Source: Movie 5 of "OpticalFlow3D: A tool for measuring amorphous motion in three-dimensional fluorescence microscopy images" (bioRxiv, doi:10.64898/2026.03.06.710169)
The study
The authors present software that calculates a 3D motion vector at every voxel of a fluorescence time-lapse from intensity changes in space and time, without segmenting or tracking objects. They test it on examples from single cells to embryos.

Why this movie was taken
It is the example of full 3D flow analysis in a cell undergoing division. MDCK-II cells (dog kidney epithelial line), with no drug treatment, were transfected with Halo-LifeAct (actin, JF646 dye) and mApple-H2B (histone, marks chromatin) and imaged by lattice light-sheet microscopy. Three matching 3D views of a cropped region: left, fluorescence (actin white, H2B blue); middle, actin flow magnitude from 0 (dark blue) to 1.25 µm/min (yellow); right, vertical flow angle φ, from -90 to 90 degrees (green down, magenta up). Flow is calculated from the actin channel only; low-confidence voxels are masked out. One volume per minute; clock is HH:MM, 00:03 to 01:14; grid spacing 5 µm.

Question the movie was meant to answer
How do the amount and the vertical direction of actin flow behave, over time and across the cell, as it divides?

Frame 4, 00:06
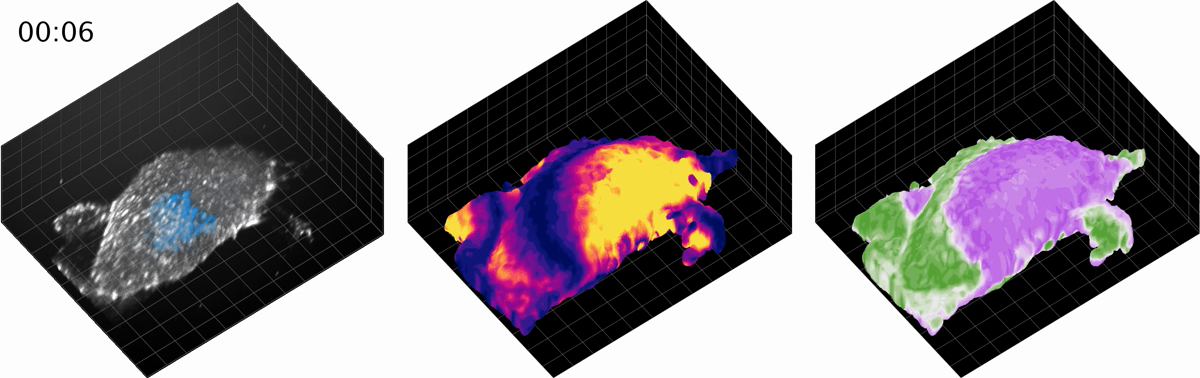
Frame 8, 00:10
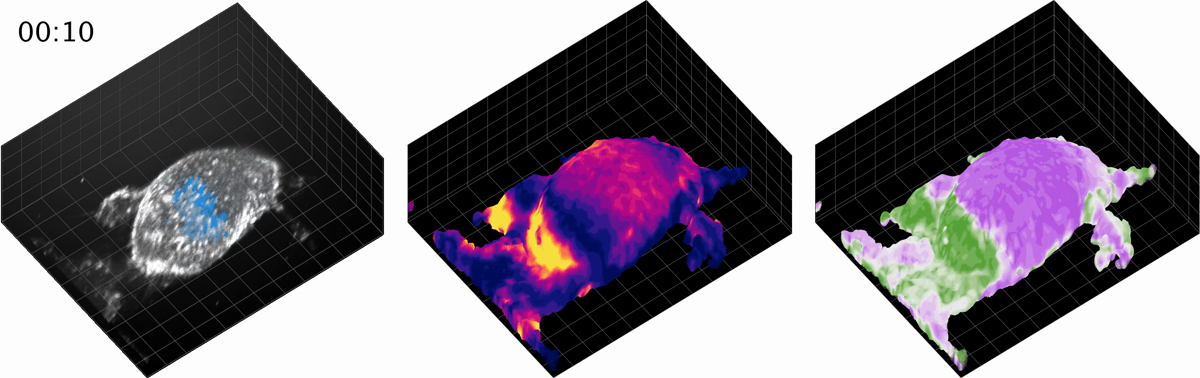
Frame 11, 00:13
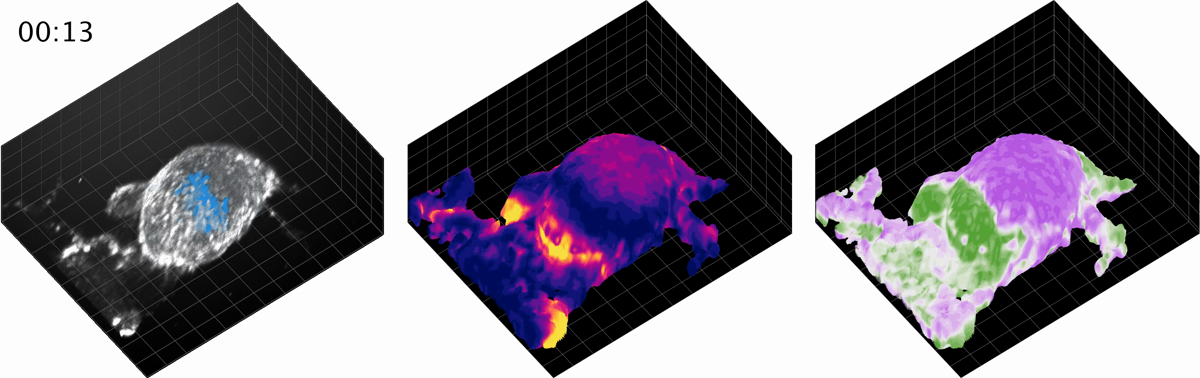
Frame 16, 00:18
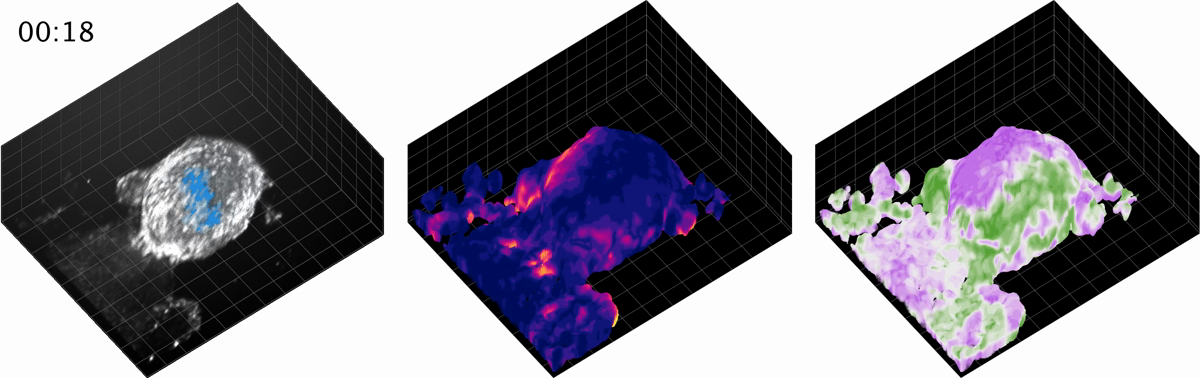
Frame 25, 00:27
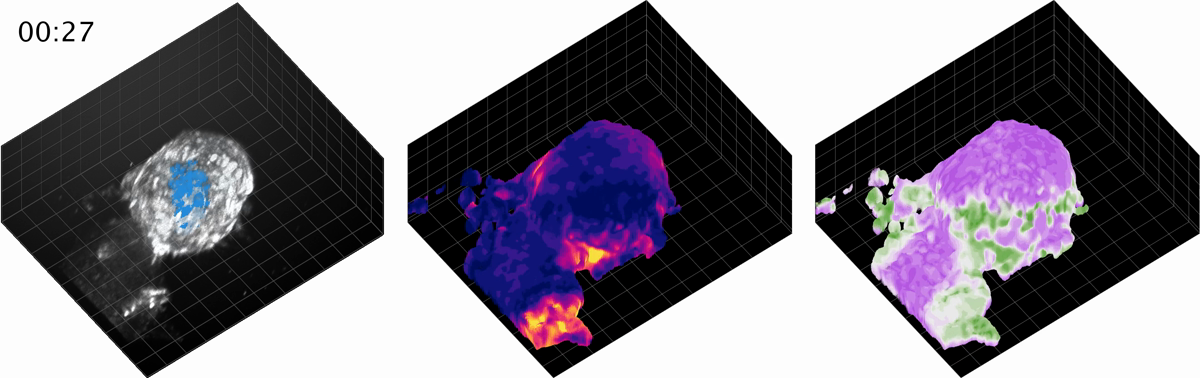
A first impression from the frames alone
The sinking sector of cortex travels around the cell between late rounding and metaphase. The frames show the downward-flow territory changing place in order. It lies at the withdrawn end at 00:11-00:13, across the near flank at 00:15, on the near and opposite flank at 00:17-00:18, and on the opposite flank at 00:19-00:21, before shrinking low on that side by 00:23. The rest of the dome mostly rises. The notes treat these as separate events (last margin reeled in, late height gain, small shift, roll). Read together they look like one sweep around roughly half the visible perimeter in about 8 min. Fast patches also change flank at 00:19-00:25. In some cultured cells, mitotic cortical actin clusters are known to revolve around the cell. Inference: a revolving cortical actin wave, or a wobbling tilt of the rounded body as attachments release in turn, could link rounding to the later reorientation of the plate. Only one partial sweep is seen, and much of it is slow.

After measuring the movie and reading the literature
Sinking side shifts around a rounding cell
In one dividing kidney cell, the side of the upper surface reported as sinking moved about two-fifths of the way around in ten minutes and then drifted back, a pattern that fits a whole cell shifting or rocking as it rounds better than an actin wave circling the cortex, and that may not exceed chance drift.

A cell rounding for mitosis must pull in its edges, lose adhesion and lift its body. In 1 of 1 dividing MDCK cell, the side of the upper cortex reported as moving down changes position in order. The border between rising and sinking cortex turns without a visible gap from the left end, across the near flank, to the right flank. Mapped onto a sphere, the sinking direction travels about 150-160 degrees between frames 8 and 18. That much is seen.

Two results limit it. The direction then swings back, from 335 to 244 degrees by frame 28, so this is not a revolution. And smooth random series with the same spectrum and mean produce as large a sweep in 7% of trials. The gradient also weakens by about half at frames 15-16 between two stronger episodes. The near side keeps sinking relative to the far side while the left-right part changes sign, so the travelling sector is largely a handover.

A circulating actin wave is not supported. A single dipole plus a height term explains 52-89% of vertical-speed variance, and no forward progression remains when it is removed. LifeAct brightness does not match vertical speed in place (r = -0.03); its brightest side goes right and stays while the sinking side turns back. A delay of about 6 min is possible (p = 0.048, tested afterwards).

What moves physically is not settled. For body displacement: the outline's far-up shift follows the near-far gradient (rho 0.69), and the chromosomes move left and up-screen at frames 16-19. Against: the left-right outline shift does not follow its gradient (rho 0.25), plate motion does so weakly, edge retreat disagrees by 46-87 degrees at frames 8-12, and texture tracking did not recover the tilt axis. I infer withdrawal of flanks plus a small shift or rocking, at about 55%. Optical flow may also exaggerate vertical motion: it is computed in pixels without anisotropy, and a toy flank moving sideways can be reported as near-vertical.

The paper pools all voxels and does not plot this pattern; Figs S2 and S6 do not cover it. Direction-dependent retraction in mitotic rounding is known in HeLa cells. The revolving-cluster paper could not be opened. With one cell and no perturbation this is a modest case of known behaviour. Raw volumes with rigid motion removed, in more cells, would decide.

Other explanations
(1) Separate local movements that look ordered by chance, about 30%. For: p = 0.07 against smooth surrogates; trough at f15-16 between two episodes; the flow is smoothed in time, so directions drift smoothly; one cell. Against: the border turns frame by frame without a gap.
(2) Revolving cortical actin wave, about 10%. For: the brightest LifeAct side also shifts, 218 at f17, 288 at f19, 318 at f24, 346 at f29; shifted by 6 min it follows the sinking side of f8-21 with circular r 0.96, surrogate p 0.048 allowing for the choice of lag but tested after the fact. Against: same-time circular r 0.27 in f9-21 and -0.91 in f18-29; brightness against vertical-speed anomaly r -0.03; bright patches gather on the right and remain; the flow sector reverses; no forward sweep remains after removing the dipole. A wave that itself looks like a dipole would also be removed, so this test lowers but does not exclude it.
(3) Rendering or colour artefact, about 5%. Against: coherent in the top cap and partly matched by outline and plate motion. Brightening read as motion is not excluded (r -0.23).

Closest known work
Nearest opened: PMC4910015 (keyword passages), HeLa edge-retraction velocity by angle in mitotic rounding, which predicts spindle axis. Same: direction-dependent retraction during rounding. Different: 2D edges. Left as new: only that in one MDCK cell the side of reported downward flow shifts in order and returns.
PMC11076292 (keyword passages): cycling actin wave around mitochondria in interphase and metaphase; cites Mitsushima 2010, "Revolving movement of a dynamic cluster of actin filaments during mitosis". Same: moving actin assembly in mitosis. Different: organelle assembly, not surface displacement.
Mitsushima 2010 could not be opened; known from title and memory only.
PMC4696517 (abstract only): MDCK cells round against pillars and can be pushed out.
PMC10165398 (abstract only): partial adhesion loss drives rounding in interphase cells.

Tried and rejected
Rigid-body fit to 2D actin texture: R2 0.12-0.62 in f9-21, tilt axis did not match, although a known image shift was recovered; inconclusive. Intensity kymograph for a revolving cluster: not in step with the sinking side. Height confound: a height term lowers starting azimuth by about 35-40 deg at f8-9, sweep remains. Edge retreat: partial order, weak against shifted series. Dipole removal: no forward sweep remains. Smooth surrogates: sweep size not clearly above chance. Movie 6 control: no vertical-angle panel.

